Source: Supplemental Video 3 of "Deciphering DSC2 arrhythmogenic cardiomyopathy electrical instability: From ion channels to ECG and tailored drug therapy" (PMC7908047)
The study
The authors investigate a DSC2 (desmocollin 2, a desmosomal cadherin) missense variant found in a patient with arrhythmogenic cardiomyopathy, using patient heart samples, patient-derived cardiomyocytes and zebrafish. In zebrafish they knock down the orthologue dsc2l with morpholinos and measure heart function.

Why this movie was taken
It is one of three companion recordings of the beating heart at 3 days post-fertilisation (uninjected wild type, start-codon morphant, splice morphant). This one is the splice morphant: a wild-type-strain embryo injected at the one-cell stage with a morpholino (5 ng) against the dsc2l exon2/intron2 splice site. It is a single-panel greyscale high-speed recording at 120 frames per second; no fluorescent marker is described. Such movies were used to measure the contractile distance of the atrium and ventricle. There is no printed clock or scale bar, and the file's playback speed relative to real time is not stated.

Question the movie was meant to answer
How does the heart beat in an embryo with dsc2l knocked down, and how far do the atrium and ventricle move with each beat, for comparison with a wild-type embryo?

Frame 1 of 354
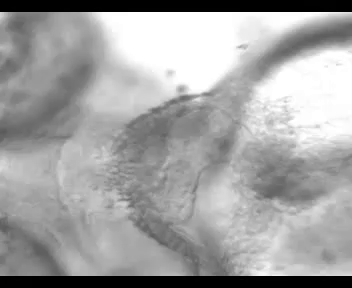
The heart of a 3-day zebrafish embryo lies behind the eyes and in front of the yolk, and it is visible without labels because the tissue is translucent and its walls and blood cells scatter light. At this age it has two chambers, each a thin myocardial wall lined by endocardium. In a normal heart, pacemaker cells at the venous inflow start a wave of depolarisation that crosses the atrium, slows at the atrioventricular canal and then spreads through the ventricle, so the atrium fills the ventricle before the ventricle ejects.

Desmosomal cadherins such as dsc2l help anchor cardiomyocytes to one another and are linked to their intermediate filaments. The splice morpholino should lower dsc2l, so the movie tests whether weaker adhesion, and perhaps altered electrical coupling, changes how far each chamber wall moves.

At this moment the heart fills the space between head and yolk as a rounded mass of overlapping walls, with a thin, sharp wall facing a clear, probably fluid-filled pericardial space. I cannot yet assign atrium and ventricle securely. One frame gives neither beat phase nor rhythm, and the pericardial space alone does not establish oedema without the wild-type comparison.

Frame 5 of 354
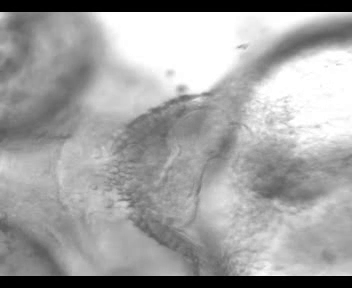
The heart is in the quick phase of a beat, and the dense tissue beside the clear space moves first. Its edge lifts away from that space by frames 3–4 while its interior lightens, so the bend between it and the thin cardiac wall is pulled straight, then re-forms as a rounded shoulder. This looks like a chamber contracting and losing blood.

The thin wall follows. Its upper end bows toward the yolk from the start, but its middle stays still until about frame 3 and only then swings out. The thin-walled region darkens abruptly between frames 3 and 5, which fits blood being pushed into it from the neighbouring chamber, although tissue moving through focus could also darken it. A fine wall fold near the yolk changes from a slanting line to an arch.

A second, inner boundary sharpens and its upper end shifts the same way, so part of the motion may be the whole chamber being carried along. The file's true rate is unknown, so I count time in frames. This stretch shows neither rhythm nor full excursion, nor any effect of dsc2l loss.

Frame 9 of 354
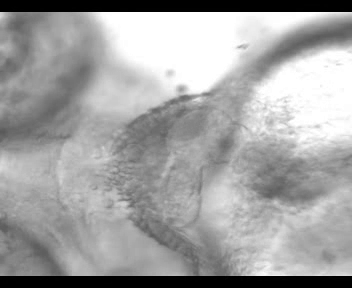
The chamber beside the pericardial space is reaching the end of its filling: the lower part of its outer wall keeps swinging toward the yolk and is furthest out at about frames 8–9, while the upper part barely moves. The middle of the inner boundary shifts toward the yolk as well, so the two edges travel together and the visible width does not grow here. This supports my earlier suggestion that part of the motion is the whole chamber being carried along. Only the upper tip of the inner boundary slips back toward the head.

The rounded shoulder has become a nearly right-angled notch. The adjoining wall, bordering the dense, probably blood-filled region, moves back toward the clear space quickly at first and then almost stops, as a chamber relaxing after contraction would. This notch may be the atrioventricular junction, making the chamber that has just filled the ventricle and its neighbour the atrium, but I see no individual blood cells crossing between them in these frames.

The slowing near the notch fits local filling coming to an end. No complete beat has occurred, so neither conduction nor a dsc2l effect can be judged.

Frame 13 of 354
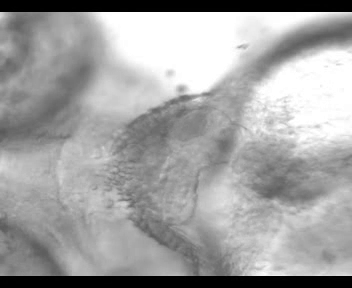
The probable ventricle has stopped expanding and may be starting to contract: its outer wall, which had been swinging toward the yolk, now withdraws steadily toward the head. The middle and lower wall travel farthest, while the end at the notch moves less and its right angle softens into a slope. This puts the wall's turning point near the start of this interval and supports the earlier suggestion that filling was ending.

In systole, calcium released into ventricular cardiomyocytes makes their sarcomeres shorten, drawing the wall inward against the blood. The wall also becomes slightly wavy, as if tension is uneven or lost, but a shifting focal plane could do this.

The inner boundary drifts headward too, so the chamber has not clearly narrowed, and the whole heart may be being pulled along instead. The neighbouring, probably atrial, wall barely moves. I see no ejection of blood, so the reversal alone cannot confirm systole or reveal a dsc2l effect.

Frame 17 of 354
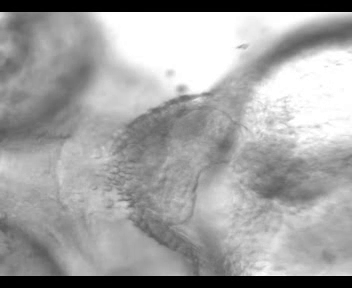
The probable ventricle has finished its inward stroke: its middle and lower outer wall, which had withdrawn steadily, barely moves now and lies about where it was when the recording began. The sequence of outward swing, turn and withdrawal to rest supports the suggestion that this was systole. The chamber narrowed only slightly, because its inner boundary moved headward too. The upper end near the notch edges back toward the yolk, opening the corner into a longer slope, so the junction is already loosening while the rest of the wall is still.

The neighbouring chamber is probably refilling meanwhile. Dark granules, probably blood cells, appear at its yolk-side neck by about frame 13 and drift into its interior, which gradually darkens. Blood entering from the yolk side makes this chamber more likely the atrium. A dense oval area there loses its sharp edge, possibly as blood mixes into it.

Inside the ventricle, the inner boundary fades and fine lines parallel to the outer wall become clearer. These could be folds in shortened wall tissue, though a small shift in focus would look similar.

Neither weak contraction nor a conduction delay from dsc2l loss can be read from so short a pause.

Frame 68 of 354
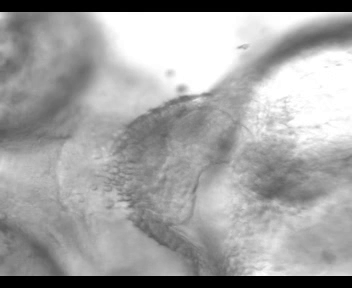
The heart is repeating an ordered beat: after about three cycles of 16–17 frames its walls are almost exactly as they were, so it shows no sign of progressive dilation or failure. The quick phase comes first. The edge of the dense neighbouring chamber pulls in, away from the pericardial space, and its granular contents clear. At the same time the upper end of the thin wall bows out, so the notch is briefly pulled straight. The thin-walled chamber darkens at once and its lower wall swings toward the yolk. The dense chamber's edge then returns, the lower wall withdraws headward over about five frames, and the heart pauses while the dense chamber darkens again with inflowing granules.

This reciprocal motion and shading is what an atrium emptying into a filling ventricle would give. I cannot follow single cells through the junction, but the inflow and the order of movement make the assignment likely. In other zebrafish larvae, ventricular filling depends largely on atrial contraction [PMC8771564].

At 120 per second this would be some 7 beats per second, implausibly fast at this age, so the file was probably saved at fewer frames per second.

Wall travel is small relative to the chamber, but without the wild type I cannot attribute that to dsc2l loss.

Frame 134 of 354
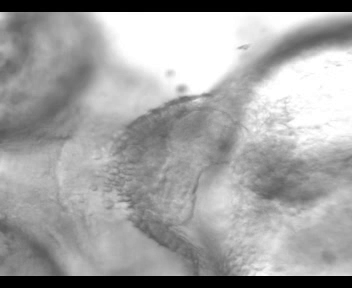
The heart has held its rhythm and shape: the tissue has returned to nearly the same state, and the 66-frame gap fits about four more beats of 16–17 frames. The pacemaker therefore seems to keep a steady rate, with each beat in between arriving on time. I see no sign of progressive dilation or growing pericardial space.

Each beat remains lopsided in time. The dense chamber's edge pulls in and the notch is lost and re-formed within about four frames. The lower wall swings out over about six frames, withdraws over about five, and then rests until the next impulse. A bright inner fold sharpens as the quick phase begins, shifts toward the yolk with the outer wall, then blurs. Since both boundaries move the same way, part of the travel is probably the chamber being carried along, so wall travel overstates how much the ventricle actually fills. The fold could also mark wall tissue buckling as it contracts, or passing through focus.

Thus dsc2l knockdown, however complete here, leaves coordinated beating; reduced wall travel still needs the wild type to judge.

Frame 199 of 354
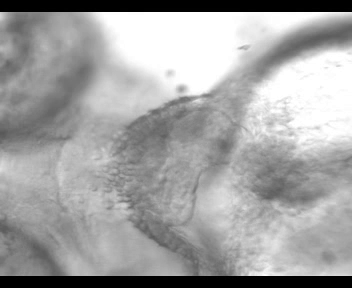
The heart keeps a steady, one-to-one beat. Its walls return to nearly the same state, and the 65-frame gap fits four more cycles of 16–17 frames. Wall travel and the clear pericardial space look unchanged, so I see no drift towards arrhythmia, dilation or weakening.

Motion in the two regions remains staggered. The dense chamber's edge first draws in and erases the notch, which re-forms two to three frames later. The lower wall then reaches its furthest point towards the yolk about five frames after the junction was straightest, and withdraws. As the notch sharpens, the oval area above gains a clear lower edge, then fades. This could be blood refilling that chamber, or tissue passing through focus.

The fixed order suggests that the regions are still coupled, atrium before ventricle. A contracting ventricle tugging on the junction is an unlikely cause of the lost notch, because at that moment the ventricle's wall is moving outward and its interior is darkening, as in filling.

The order of contraction is therefore preserved despite the morpholino; whether rate or strength is altered cannot be judged from this embryo alone.

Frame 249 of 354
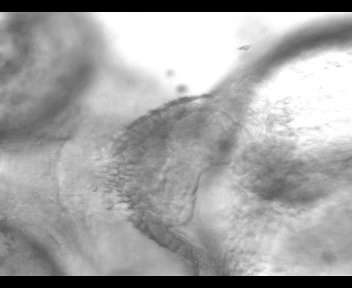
The heart has kept its regular beat and resting shape: the 50-frame gap fits three more cycles of 16 to 17 frames, and the walls and pericardial space have returned to nearly the same state. I see no cumulative dilation or failure, though one short recording cannot exclude rare arrhythmia.

The lower wall reaches its furthest point toward the yolk shortly after the notch re-forms, withdraws within four to five frames, then barely moves for about a third of the beat, while the notch slowly slackens. During that pause blood-like granules gather in the dense chamber. An abrupt movement followed by a pause fits triggered ventricular contraction, then a quieter interval in which the atrium refills before the next impulse.

The inner fold travels with the outer wall, so much of the motion is still chamber displacement. Wall travel alone could therefore misstate true shortening, and a dsc2l effect on it needs the wild-type comparison.

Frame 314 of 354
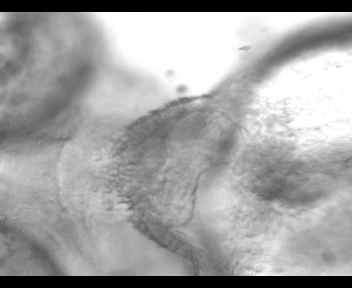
The heart is still in steady rhythm with the same resting shape: the 65-frame gap fits four more beats, with no visible dilation or growth of the pericardial space.

The junction between the two regions behaves like tissue pulled taut and released. The dense, probably atrial, tissue draws in until the notch disappears, and its edge returns to its resting place within about four frames. It then moves slightly further, by roughly a tenth of its travel, before settling. This small excess comes as the lower wall withdraws, so ventricular contraction may be drawing the junction toward itself; elastic recoil could also produce it, and it is close to the smallest movement I can resolve. The lower wall peaks about five frames after the junction is straightest and withdraws over four to five frames. The quiet phase that follows takes about a third of the beat.

No wall separation is visible despite this repeated strain. Remaining dsc2l and other junctions, such as N-cadherin adherens junctions, probably maintain adhesion, but the movie cannot show molecular coupling.

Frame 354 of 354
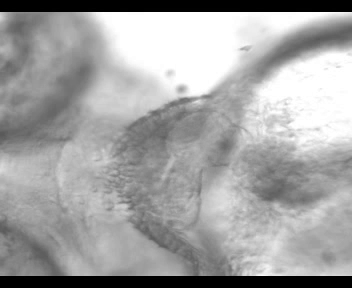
The heart ends the recording beating as steadily as it began: it passes through about two and a half more cycles here, and matching states in the last full beat lie 16 frames apart, giving roughly 21–22 beats overall with no visible drift in shape or pericardial space.

That last beat shows the order clearly. The lower wall drifts headward and its lower end curls inward, then the probable atrium contracts and the junction is pulled straight within about two frames. The junction springs back and re-forms its corner as the lower wall of the probable ventricle swings out toward the yolk and its interior darkens. The inner fold brightens while the junction is stretched, so it may be wall tissue buckling under tension, or moving into focus. The fold shifts less than the outer wall during this swing, so the ventricle does widen a little. Across a whole beat, though, the two move largely together and the visible width changes by only about a tenth, so displacement still makes up most of the wall's travel.

Despite the dsc2l morpholino, the impulse probably still spreads in order. Whether excursion is reduced depends on the wild-type recording.

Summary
In a larval zebrafish heart, a pacemaker impulse normally crosses the atrium, pauses at the atrioventricular canal and then contracts the ventricle. Calcium-driven sarcomere shortening moves the walls, and cell junctions transmit that force.

This splice-morphant heart made about 21–22 regular beats over frames 1–354, one every 16.4 frames on average, with every interval 16 or 17 frames. That would be about 7 per second at 120 frames per second, against about 4 per second reported in other larvae [PMC8771564], so the file was probably saved at fewer frames per second and I give times in frames.

In each beat, the dense chamber's edge draws in, its interior lightens, and the junction is pulled straight within about two frames. The thin-walled chamber darkens at once and its lower wall swings toward the yolk, peaking about five frames later as the junction re-forms its corner. That wall then withdraws over four to five frames and rests for about a third of the beat. During the rest, blood-like granules enter the dense chamber from the yolk side. The dense chamber is therefore probably the atrium and the thin-walled one the ventricle, although I could not follow single cells between them. Wall travel is nearly constant, without progressive dilation or failure.

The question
The movie answers this partly. The heart beats regularly, with one atrial and one ventricular movement per cycle in a fixed order, and no missed or conspicuously weak beat.

The ventricle's outer wall travels about a seventh of that chamber's visible width, but its inner boundary moves the same way, so the width changes by only about a tenth. In the companion wild-type embryo, the ventricle's yolk-side wall moves while the opposite end stays nearly still, shortening the long axis by about 15%. This fits weaker shortening in the morphant but does not prove it: the axes, tilt and focus differ, there is no scale bar, and each condition is one embryo.

The wild type beats once every 10 frames of its file. If the files were saved at the same rate, this morphant beats about 40% more slowly. In the start-codon morphant, the atrium beats every 11.2 frames, and the ventricle's wall moves once per two atrial beats, as in two-to-one atrioventricular block. The splice morphant shows no such block. Whether knockdown causes these differences, or pericardial oedema, needs several embryos.

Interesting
First, the two morphants differ: slow one-to-one beating here, apparent two-to-one conduction in the start-codon morphant. I am confident of the wall-motion ratios and unsure of the cause, which could be knockdown strength, off-target effects or individual variation. Voltage mapping of both chambers, with measured knockdown and rescue, would separate these.

Second, the inner fold travels with the outer wall, so edge travel mixes displacement with shortening. I am moderately confident, and it matters for the study's contractile distance. Tracking both walls in a myocardial reporter line by light-sheet microscopy would test it, since focus changes could mimic the fold's motion.

Third, the junction moves slightly past its resting place as the ventricular wall withdraws. This could be the contracting ventricle drawing the junction toward itself, or elastic recoil after atrial contraction. The movement is near the limit of resolution, so I am unsure of both its size and its cause. Calcium imaging of labelled myocardium, and brief contraction block, would help.

